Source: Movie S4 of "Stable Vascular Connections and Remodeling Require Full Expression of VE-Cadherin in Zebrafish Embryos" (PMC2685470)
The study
The authors inject zebrafish embryos at the 1- to 4-cell stage with splice-blocking morpholinos against VE-cadherin (cdh5), an endothelial cell-cell adhesion protein, at low doses for partial knockdown or high doses for strong knockdown, and examine the vessels, heart and blood circulation.

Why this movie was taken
It shows the trunk of a living embryo from the partial-knockdown (low-dose) group at about 30 hours postfertilization (hpf), for comparison with the trunk of a control embryo and of a high-dose embryo. The embryo is anaesthetised, mounted in methylcellulose and filmed through a stereomicroscope with a video camera. Single panel, transmitted light, no fluorescent marker; lateral view, anterior to the left. In the matching control movie the authors identify the upper trunk vessel as the dorsal aorta and the lower one as the posterior cardinal vein. The exact dose and morpholino for this embryo, frame interval and scale are not stated; no clock is printed.

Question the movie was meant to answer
What is the state of blood circulation in the trunk of an embryo with partially reduced VE-cadherin?

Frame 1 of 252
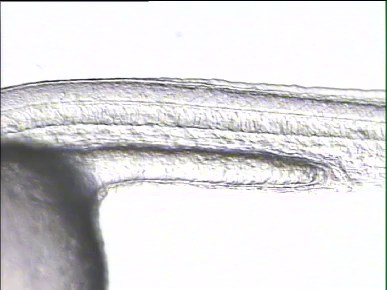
The trunk of this roughly 30 hpf embryo carries its first circuit: the heart drives blood tailward through the dorsal aorta, just beneath the notochord, and the posterior cardinal vein returns it headward above the yolk extension. Endothelial cells line both tubes, and VE-cadherin joins them at adherens junctions, linked through catenins to actin. In other vertebrate work, these junctions help endothelium form sealed, continuous lumens. Here the morpholino blocks splicing of cdh5 transcripts only partially, so the test is whether the remaining protein supports a connected, perfused loop. Weak flow could arise in the trunk vessels themselves, but also upstream, in the heart or its connections, so the trunk alone cannot locate the fault.

The body plan has formed well: the neural tube lies over a straight notochord with vacuolated cells, and the yolk has drawn out into a slender extension, which argues against gross delay or general toxicity. Between notochord and yolk extension, a strip of tissue with faint lengthwise lines occupies the position of the aorta and vein, although their walls are hard to separate without a label. No large pool of blood is evident. Whether blood cells are moving, and in which vessel, cannot be judged from one still; displacement across later frames must show it.

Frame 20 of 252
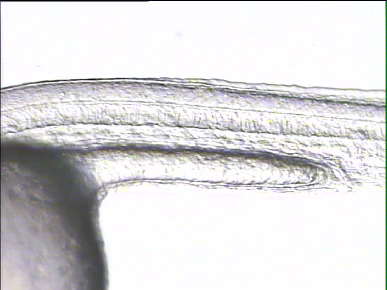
Blood is circulating through this trunk: the heart is pushing cells tailward through the dorsal aorta while the posterior cardinal vein returns others headward. Two separate files of cells move in opposite directions in the strip beneath the notochord, the upper one tailward and the lower one headward, so both vessels have an open lumen and are being perfused.

Aortic cells advance in steps, speeding up around frame 9 and slowing afterwards without reversing, as expected when each heartbeat drives a pulse into an artery. Venous cells travel more slowly and evenly, since the pulse has been damped by the time blood returns.

The cells are sparse: about a dozen are spread along the visible aorta, with clear gaps between them, rather than a packed column. The last of a loose train enters the front of the aorta within the first dozen frames, and no further cell follows in this interval. Their small, pale profiles are easily lost among the steady lengthwise marks, which belong to vessel walls or overlying tissue. No blood collects beside the vessels, so the VE-cadherin that remains appears enough to keep a connected route through this part of the trunk.

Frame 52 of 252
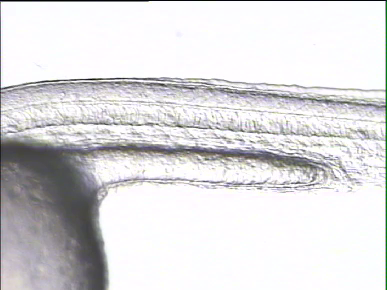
The heartbeat keeps driving the train of blood cells tailward, with surges in the aorta near frames 22, 36 and 49. The spacing of about 14 frames is regular, and cells slow between surges but never run backward, so the aorta carries pulsatile forward flow rather than cells rocking in a blocked vessel.

The supply of cells is uneven. None enters the front of the visible aorta in this interval, so as the train moves toward the tail it leaves the anterior aorta clear of cells. Plasma is probably still moving there, because the cells downstream keep stepping at the same rhythm. In the vein, several cells travel headward together above the yolk extension, while others near its tail end move more slowly.

The patchy delivery could mean that few red cells have entered the circulation or that some are held up elsewhere; the trunk alone does not say which. The vessel strip does not swell, and no cells gather beside it.

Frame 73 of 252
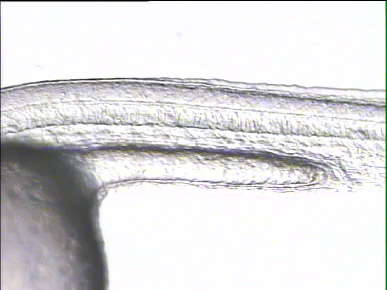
A new cluster of blood cells enters the front of the aorta at about frames 55 to 65, after roughly three heartbeats in which none came through. The cluster moves tailward with the next aortic surge, near frame 64, while the earlier train continues toward the tail ahead of it. Cells therefore arrive in batches, which suggests that their release into the aorta, or their passage through vessels nearer the heart, is irregular although the pulse itself is regular.

The vein continues to carry cells headward. One venous cell above the middle of the yolk extension now slows almost to a standstill while others pass it, probably because it has come close to or touched the vessel wall; a white cell crawling on the endothelium is another possibility.

The yolk flank shows only faint, directionless variation in texture, with no cells travelling across it. The venous return over the yolk is therefore not seen here, and that route may simply lie outside this view or focus.

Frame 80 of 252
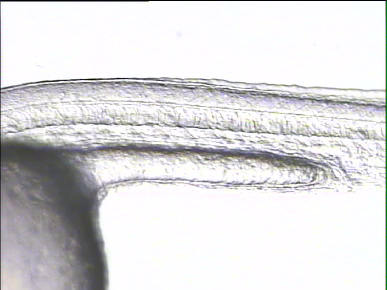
One aortic surge, peaking near frame 76, carries the blood cells tailward within this half-heartbeat. The cells step forward by about a tenth of the yolk extension's length, while those in the vein drift a shorter distance headward. This contrast, with one vessel pulsatile and fast and the other slow and even, is what an arterial and a venous limb of one circuit should show.

The cluster that recently entered the front of the aorta moves on, and one of its cells begins to lag close to the dorsal wall. A cell beside the wall should travel more slowly than one in midstream, because flow falls toward the endothelium; brief adhesion is also possible. The older train has moved well ahead, leaving a stretch between the two groups with no visible cells.

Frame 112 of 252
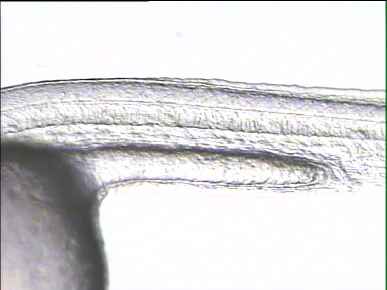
The aorta keeps pulsing forward, with surges near frames 90 and 104, but it carries few cells. The older train is now leaving at the tail end, the newer cluster is still near the front, and the stretch between them is almost free of cells. Only one further cell enters, at about frame 90. Continued stepping of cells on either side of this stretch makes it likely that cell-poor plasma is flowing through it.

The cell lagging at the dorsal wall of the aorta stays nearly in place until about frame 102 while its companions pass far beyond it, and then it begins to move again. That points to a brief, reversible hold at the wall. It does not show damage to the endothelium.

The vein still returns cells headward, and a fresh group enters it from the tail. Cells reaching the trunk vein after the aorta has emptied would be expected if they had been delayed in the slower tail circulation.

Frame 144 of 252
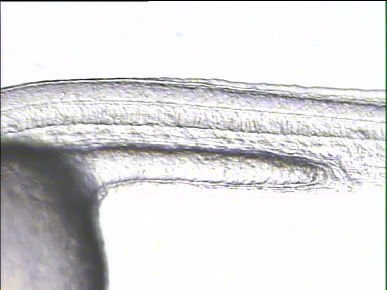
Circulation continues through a nearly cell-free stretch of aorta. About five cells are visible along the whole vessel, and its tail end carries almost none after the last of the older train has left. The newer cluster keeps stepping tailward with surges near frames 118 and 131, so the scarcity reflects few cells in the blood reaching this segment and not a stopped pulse. Only two more cells enter from the front, one at a time.

The delayed aortic cell, having moved on a short way, slows again near the dorsal wall from about frame 120. Such stop-and-go travel fits repeated contact with the endothelium.

The vein is busiest at its tail end, where cells move headward at about half the speed seen above the middle of the yolk extension. Slower movement there probably reflects a wider or branching channel. The cells still pass forward, so this is crowding within a moving stream and not a static pool.

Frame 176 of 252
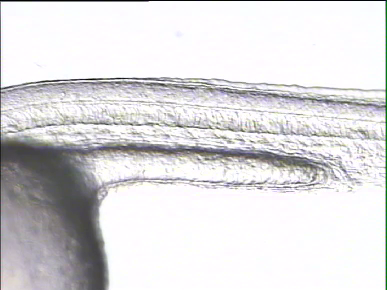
The aorta receives another small cluster of cells at about frame 157 to 160, and the heartbeat carries it tailward in the same stepped fashion as before. The cell that had been held near the dorsal wall moves off again early in this interval and travels with the stream, so its delay was temporary. The previous cluster meanwhile reaches the tail end of the aorta, having crossed the length of the yolk extension in about six heartbeats.

Venous cells keep arriving from the tail and pass headward. One cell above the front half of the yolk extension hardly advances while several others overtake it, which again suggests a cell in contact with the wall and a lumen wide enough for others to pass.

No cells collect beside either vessel. The junctions supported by the remaining VE-cadherin are therefore holding a conducting tube under pulsatile load here, although a leak of plasma alone would go unseen.

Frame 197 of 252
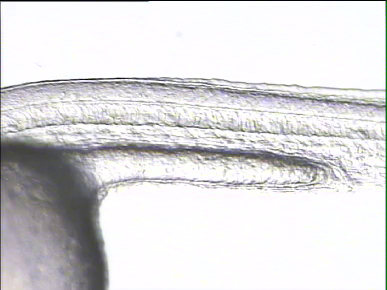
The trunk circuit keeps running, with an aortic surge near frame 185 and cells moving tailward in the aorta and headward in the vein. One more cell enters the aorta from the front at about frame 180, behind the small cluster that came in before it. The aorta now carries about seven visible cells, still widely spaced.

More cells come into the vein from the tail, where they remain slow and close together before spreading out above the yolk extension. They keep advancing, so the vein is draining the tail rather than trapping blood in it.

The rhythm of the aortic steps has not weakened noticeably, which argues against flow failing under anaesthesia during this stretch.

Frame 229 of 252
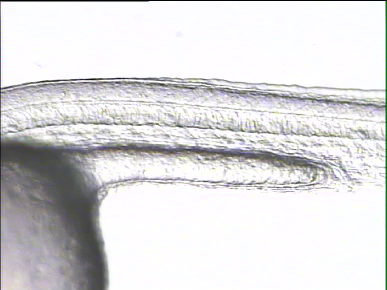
Several blood cells enter the aorta together at about frames 199 to 203, followed by another near frame 212, and the circulation becomes slightly richer in cells. Surges near frames 200, 212 and 227 carry them tailward. An isolated cell far ahead of them leaves the visible aorta at its tail end, while the vein continues to return cells headward at a slower, steadier pace.

The repeated arrival of small groups separated by gaps shows that cell delivery varies from beat to beat even though the pulse is regular. Irregular release from an upstream vessel, or simply a low number of circulating cells, could produce this.

The strip neither widens nor gathers blood beside it. Here the lack of pooling is informative, because both vessels are carrying flow and their walls are loaded by it: gross bleeding from this segment is unlikely, though small plasma leaks remain invisible.

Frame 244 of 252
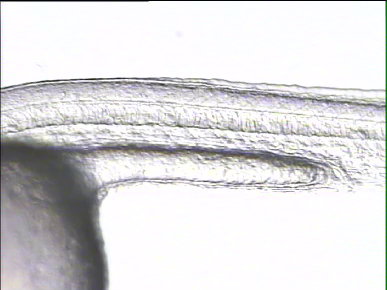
The newest group of cells moves tailward above the front of the yolk extension, pushed by an aortic surge near frame 240. No further cell enters from the front, so the aorta behind the group is clearing again, while cells ahead of it continue toward the tail. The vein carries its own cells headward throughout.

The slow venous cell is still creeping along above the front half of the yolk extension as others pass, at roughly a quarter of their speed. Wall contact, or active crawling by a white cell, could explain such slow progress; shape alone cannot distinguish them here.

The aorta and vein in this embryo are therefore both assembled and perfused. In a separate zebrafish knockdown study, VE-cadherin loss impaired heart looping and circulation while peripheral vessels looked normal (PMC2808391), so weaker delivery into this trunk could arise at the heart as well as in the vessels.

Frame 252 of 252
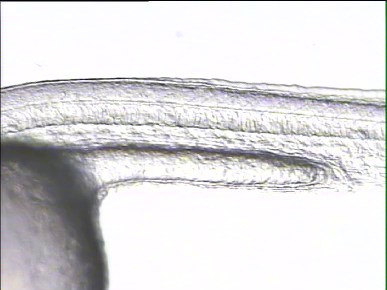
The movie closes with the trunk still perfused. This stretch falls in the slow part of the heartbeat, after the last surge: aortic cells lose speed but keep creeping tailward, and venous cells keep drifting headward. Forward movement between surges means that pressure in the aorta does not collapse between beats.

The aorta holds about nine visible cells, still separated by gaps, and the vein carries a comparable scattering. No blood has collected beside either vessel.

Partial loss of VE-cadherin has thus left this embryo with an unbroken route out through the aorta and back through the vein. The turn between the two lies beyond the view, but the continuing supply of cells from the tail implies that it is open. What stays unknown is whether the junctions leak plasma, and whether the low number of cells comes from the knockdown or from normal differences in the timing of early circulation.

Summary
In a zebrafish of this age, the heart drives blood tailward through the dorsal aorta, and the posterior cardinal vein returns it. VE-cadherin joins the endothelial cells lining both vessels. Here splice-blocking morpholinos leave some of it, testing whether that remainder supports a perfused loop.

It does in this embryo. From frame 1 to 252, blood cells move tailward in the aorta and headward in the vein. The neural tube, notochord and yolk extension stay well formed and almost still. Aortic cells advance in regular surges about 14 frames apart and never reverse; venous cells move at about half their speed, more evenly. Aortic cells are few, about 5 to 11 visible at once, and arrive in batches. None enters the front of the visible aorta from about frame 12 to 55, a cluster follows, the middle and then the rear of the aorta are nearly free of cells around frames 80 to 144, and further groups enter near frames 157 and 200. One aortic cell lags at the dorsal wall from about frame 80 to 145 and then moves on, and one venous cell creeps along while others pass. No blood pools beside the vessels. No cells are seen crossing the yolk flank.

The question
Trunk circulation is present and directed correctly, but sparse and slower than in the control movie. The same analysis of the companion movies finds two dense opposite streams in the control trunk and no directed movement in the high-dose trunk. Aortic cells in the control move about twice as far per frame, and venous cells about two and a half to three and a half times as far. The comparison assumes equal frame intervals and scale. The aortic pulse supports the first: it repeats every 14 frames here and every 15 in the control trunk, and heart movement repeats at 14 and 15 frames in the low-dose and control head movies. A near-normal rate with slower flow suggests less blood moved per beat or a wider vessel, but neither is measured. With one embryo per group, the difference cannot be assigned firmly to the dose. Real speeds are unknown because no clock or scale is given.

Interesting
First, circulating cells are scarce and come in batches although the pulse is regular. They may be held up upstream: the authors note cells accumulating in the eye of a low-dose embryo. Fewer cells made, or later entry into circulation, are alternatives. In another VE-cadherin knockdown, circulation was impaired while vessel sprouting was unaffected, and had only just begun by 32 hpf (PMC2808391), so staging matters. Confidence is high for the scarcity, low for its cause. Counting labelled red cells in the head, trunk and yolk of staged siblings would test it.

Second, cells pause at the wall in both vessels. This may be slow flow near the endothelium, brief adhesion or crawling white cells. Confidence is high for the pauses, low for the cause. Red-cell and white-cell reporters with an endothelial marker would separate these, and control embryos would show whether pausing is normal.

Third, steady streaks that curve ventrally behind the yolk extension carry no moving cells, while the vein lies just dorsal to them. They are probably pronephric duct, with moderate confidence; a pronephric reporter would test it.

The well-formed axis is not specific to partial knockdown, since the high-dose trunk also looks well formed. Dark pigment is absent in the control too, so its absence here is probably due to strain, treatment or contrast and not to the knockdown.

